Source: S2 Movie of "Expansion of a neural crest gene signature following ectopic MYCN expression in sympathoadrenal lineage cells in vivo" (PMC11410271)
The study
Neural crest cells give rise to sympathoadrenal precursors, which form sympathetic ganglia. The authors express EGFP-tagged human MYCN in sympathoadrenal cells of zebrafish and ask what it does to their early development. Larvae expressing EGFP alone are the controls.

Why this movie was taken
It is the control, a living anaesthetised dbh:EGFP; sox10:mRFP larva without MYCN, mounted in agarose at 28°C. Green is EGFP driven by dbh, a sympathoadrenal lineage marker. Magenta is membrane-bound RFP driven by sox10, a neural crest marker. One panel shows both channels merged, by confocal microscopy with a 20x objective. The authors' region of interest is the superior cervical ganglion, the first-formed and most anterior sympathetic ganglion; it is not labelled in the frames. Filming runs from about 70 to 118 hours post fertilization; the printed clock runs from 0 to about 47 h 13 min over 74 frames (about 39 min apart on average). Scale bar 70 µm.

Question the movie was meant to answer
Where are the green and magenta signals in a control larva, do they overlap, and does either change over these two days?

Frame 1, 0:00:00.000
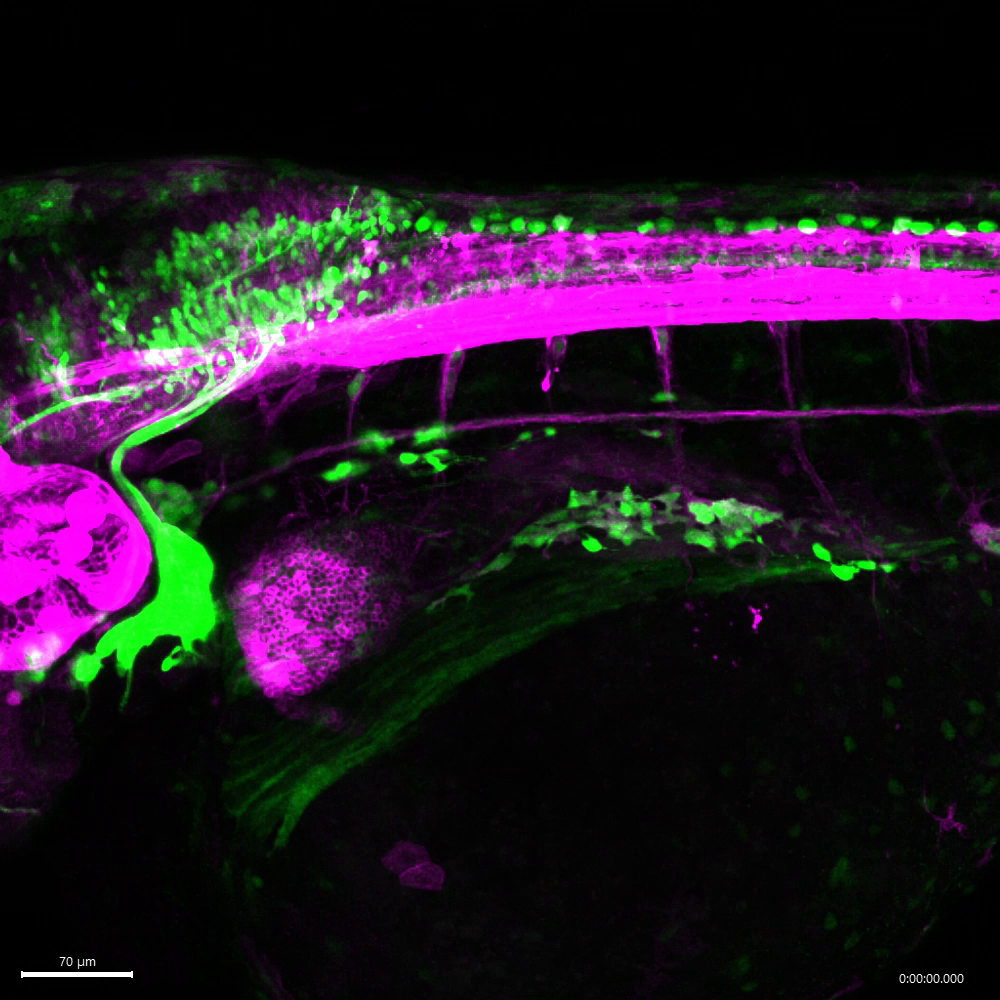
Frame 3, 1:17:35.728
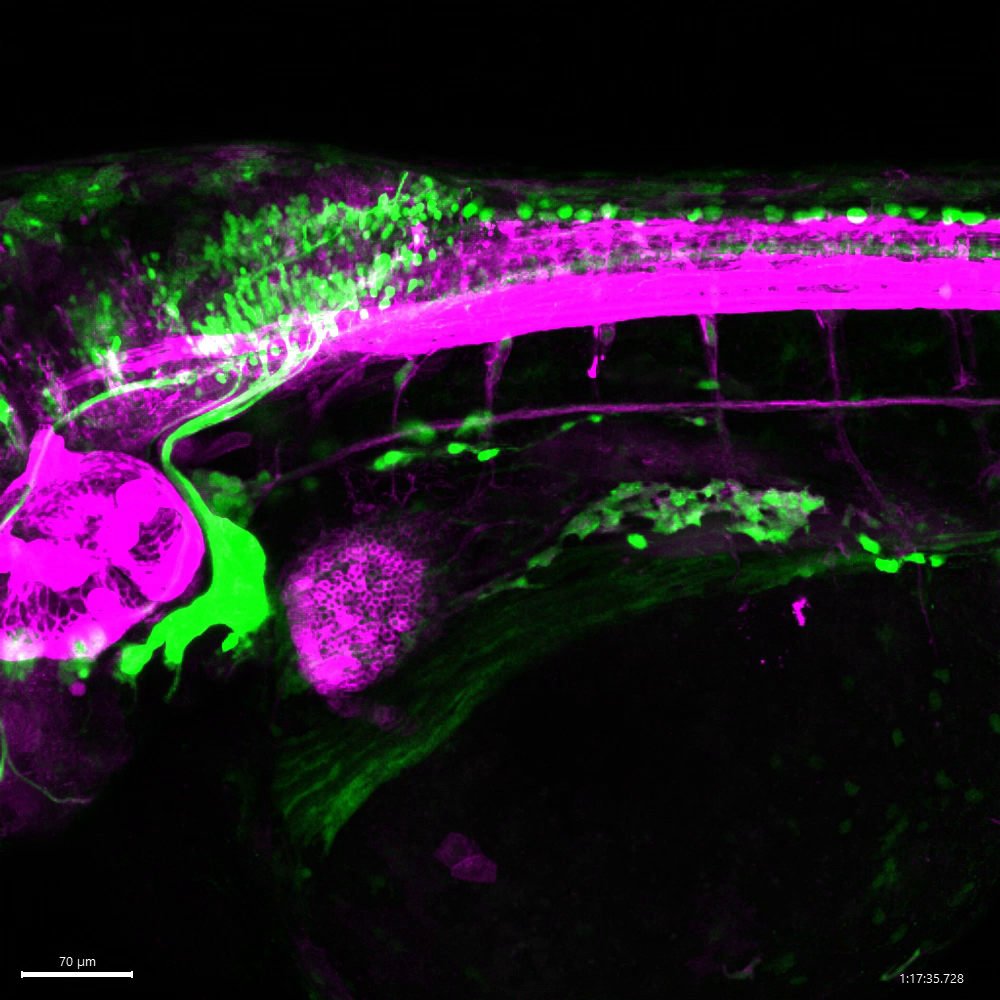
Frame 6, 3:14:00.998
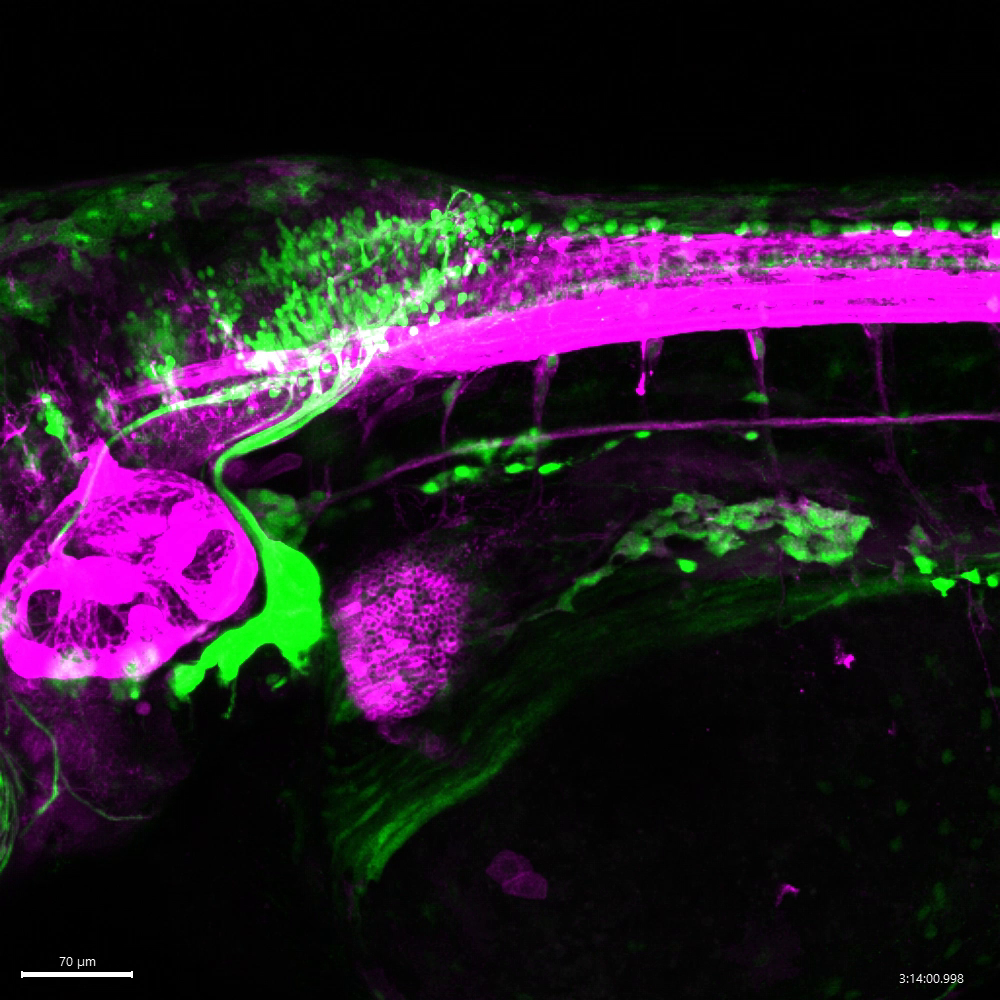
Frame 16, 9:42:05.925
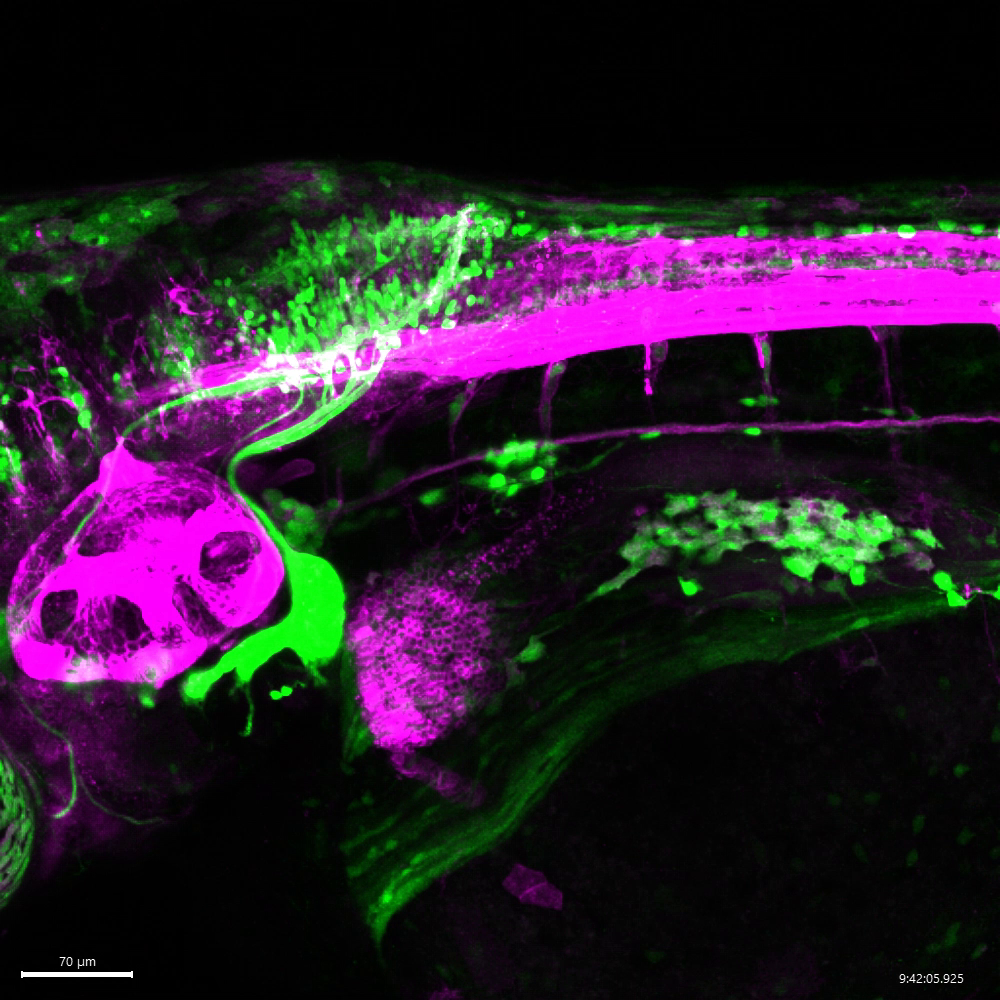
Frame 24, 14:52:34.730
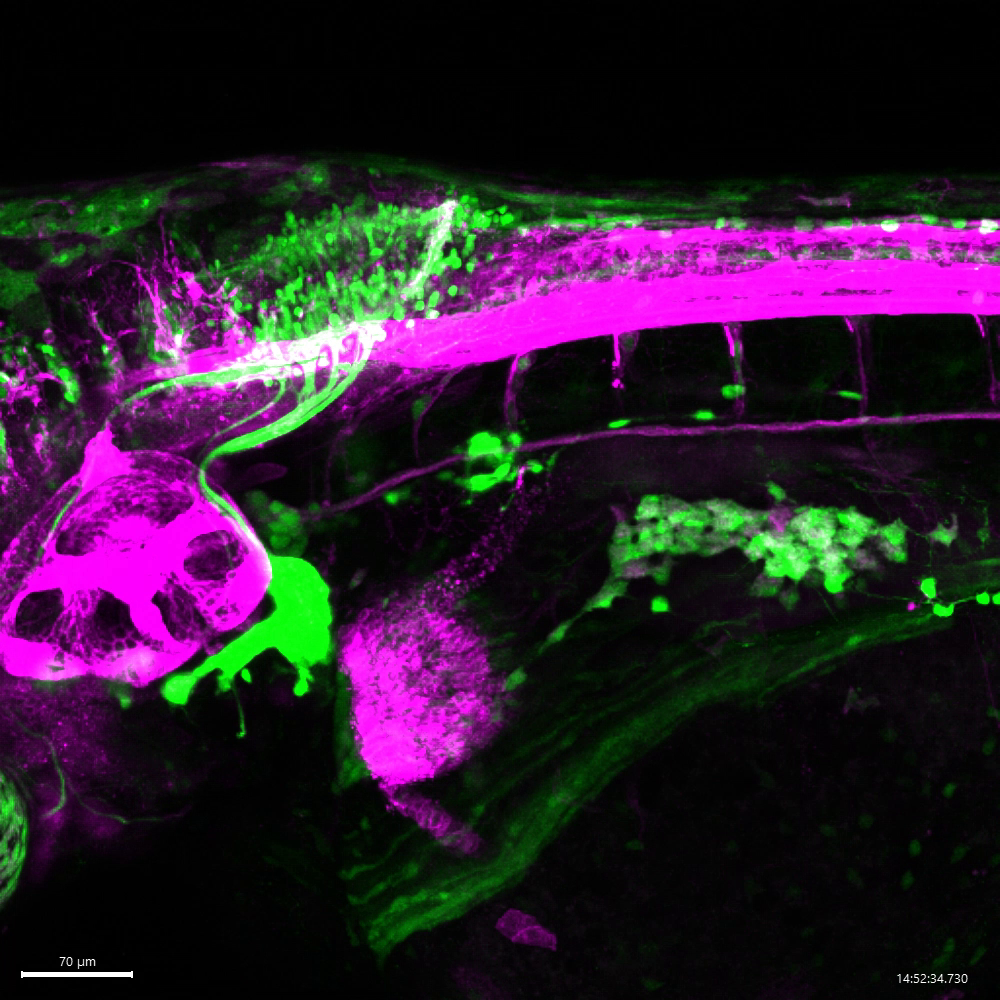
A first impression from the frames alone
Dual-signal cells form a sheet, then open into a lacy network, without MYCN. Seen: separate spiky cells carrying both EGFP and mRFP pack into a tile-like sheet by about 17 h. The sheet then opens holes, forms narrow bridges and pulls into lobes by 47 h, while nearby nerves stay put. Inference: a crest-derived population, probably pigment (iridophores over the dorsal peritoneum or swim bladder), first coheres and then retracts. It has the largest area of lasting dbh/sox10 overlap outside the CNS, so it could be mistaken for sympathoadrenal tissue. Swim-bladder expansion below could stretch it open. Reflection or autofluorescence could supply part of the signal.

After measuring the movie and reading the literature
Likely pigment-cell sheet forms, then turns gappy
In one normal zebrafish larva, a patch of cells above the yolk that glows in both colours packs together, spreads for about a day and then becomes gappy; the cells are probably light-reflecting pigment cells, which no test here proves.

First, what was not tested: no pigment marker, reflected-light image, reporter-free larva or dbh stain of this patch exists here. Cell identity, colour source and the cause of the gaps are inferred.

What is seen: in the one control larva, angular cells above the yolk carry both colours from the first frame. The patch grows from about 3,800 to 8,000 µm² by 30-34 h, then falls to about 6,600. Gaps close from 13% to 7.5% of the outline, then return to 13%, at three of three thresholds. A red-only mask confirms the late rise but not the early closing, because nerves and deeper haze enter it before frame 34. The holes are dark. The patch was gappy at the start, and its lobes precede most of its holes.

In the other larva (MYCN) the red patch is present and packs; its late gap fraction also rises a little, but it does not become two lacy lobes and its green is 10-13 times weaker. With one larva of each kind, no effect of MYCN can be claimed.

Most likely these are iridophores of the lateral patch. Position and crest label fit published descriptions. One dorsal patch in the control turns from magenta to green-white, green rising from about 15 to 121 while red stays 47-70; a second reaches only 28. Iridophores autofluoresce in both channels under 488 nm light. However, comparable dorsal red cells in the MYCN larva stay at green 0-9, which argues against autofluorescence as the main source unless the settings differed. Background tissue was 4-7 times dimmer there, so the settings question is open. I now think real EGFP in the control patch is somewhat more likely than not. That would be reporter expression, not proof of dbh expression.

Swim-bladder inflation is unlikely to drive the gaps: first inflation needs surface air, and the larvae were in agarose. Cell retraction, loss, stretch by growth and imaging stress remain.

The paper shows the patch in Fig 3 without comment; its analysis uses the boxed ganglion, which excludes it. The nearest known result is the dense sheet that loosens in skin at metamorphosis. What remains new is small: one time course of a similar change in a larval internal patch. The practical point is a caution that whole-field dbh/sox10 overlap would include these probable pigment cells.

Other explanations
1) Green mainly true EGFP from the dbh:EGFP transgene (position effect or leak) in crest-derived cells: about 60%. For: 10-13 times greener than S7; cells differ in green/red ratio (SD log R/G 0.59 at frame 26, 0.41 at 50). Against: no dbh stain of the patch. 2) Swim-bladder wall, mesothelium or other tissue: about 12%; ltk too is expressed in swim bladder. 3) Other pigment cell type: about 8%. 4) Neurons: about 5%; flat tiles without axons, distinct from round green cells with processes just below. 5) Swim-bladder inflation as cause of gaps: under 10%; first inflation needs surface air and the larva was in agarose; no direct view of the bladder. 6) Bleaching/threshold as sole cause: under 10% in S2 (3 of 3 thresholds, dark holes), less certain in the dimmer S7. 7) Cell loss, retraction, growth stretch, imaging stress, masking by unpigmented melanophores: all open.

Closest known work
Nearest: PMC4446668 (opened, passages): iridophores in TDL358:GFP; sox10:mRFP fish form a dense sheet, then loosen; differs in being skin at metamorphosis. PMC3706446 (opened, passages): iridophores sorted by dual-channel 488 nm autofluorescence; no time-lapse. PMC2265441, PMC7806166 (opened, passages): larval lateral-patch and dorsal-stripe iridophores; no sheet dynamics in passages read. PMC4853480 (opened, passages): contact-based tiling as coherent nets. PMC10281257 (opened, passages): inflation needs air. PMC11410271 (opened): shows the patch without comment. Left as new: only a time course, in one control larva, of a lateral-patch-like sheet becoming gappy at 3-5 dpf; search was limited.

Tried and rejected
Fixed-threshold mask lost the dim anterior lobe after about frame 62. A check masks took in neighbouring cells in frames 1-12, so early areas were not used. Red-only masks before about frame 34 include nerves and haze in both larvae. S7 rows at frame 25 and frame 37 include non-sheet signal. Background ratio cannot separate gain from transgene strength. My first version put autofluorescence at 60%; the S7 dorsal-cell measurement went against it and I lowered it. An object at x 614-641 in a check also gains green, but it may not be one cell and could be neuronal, so it was not counted. No paper found on dbh:EGFP in iridophores.

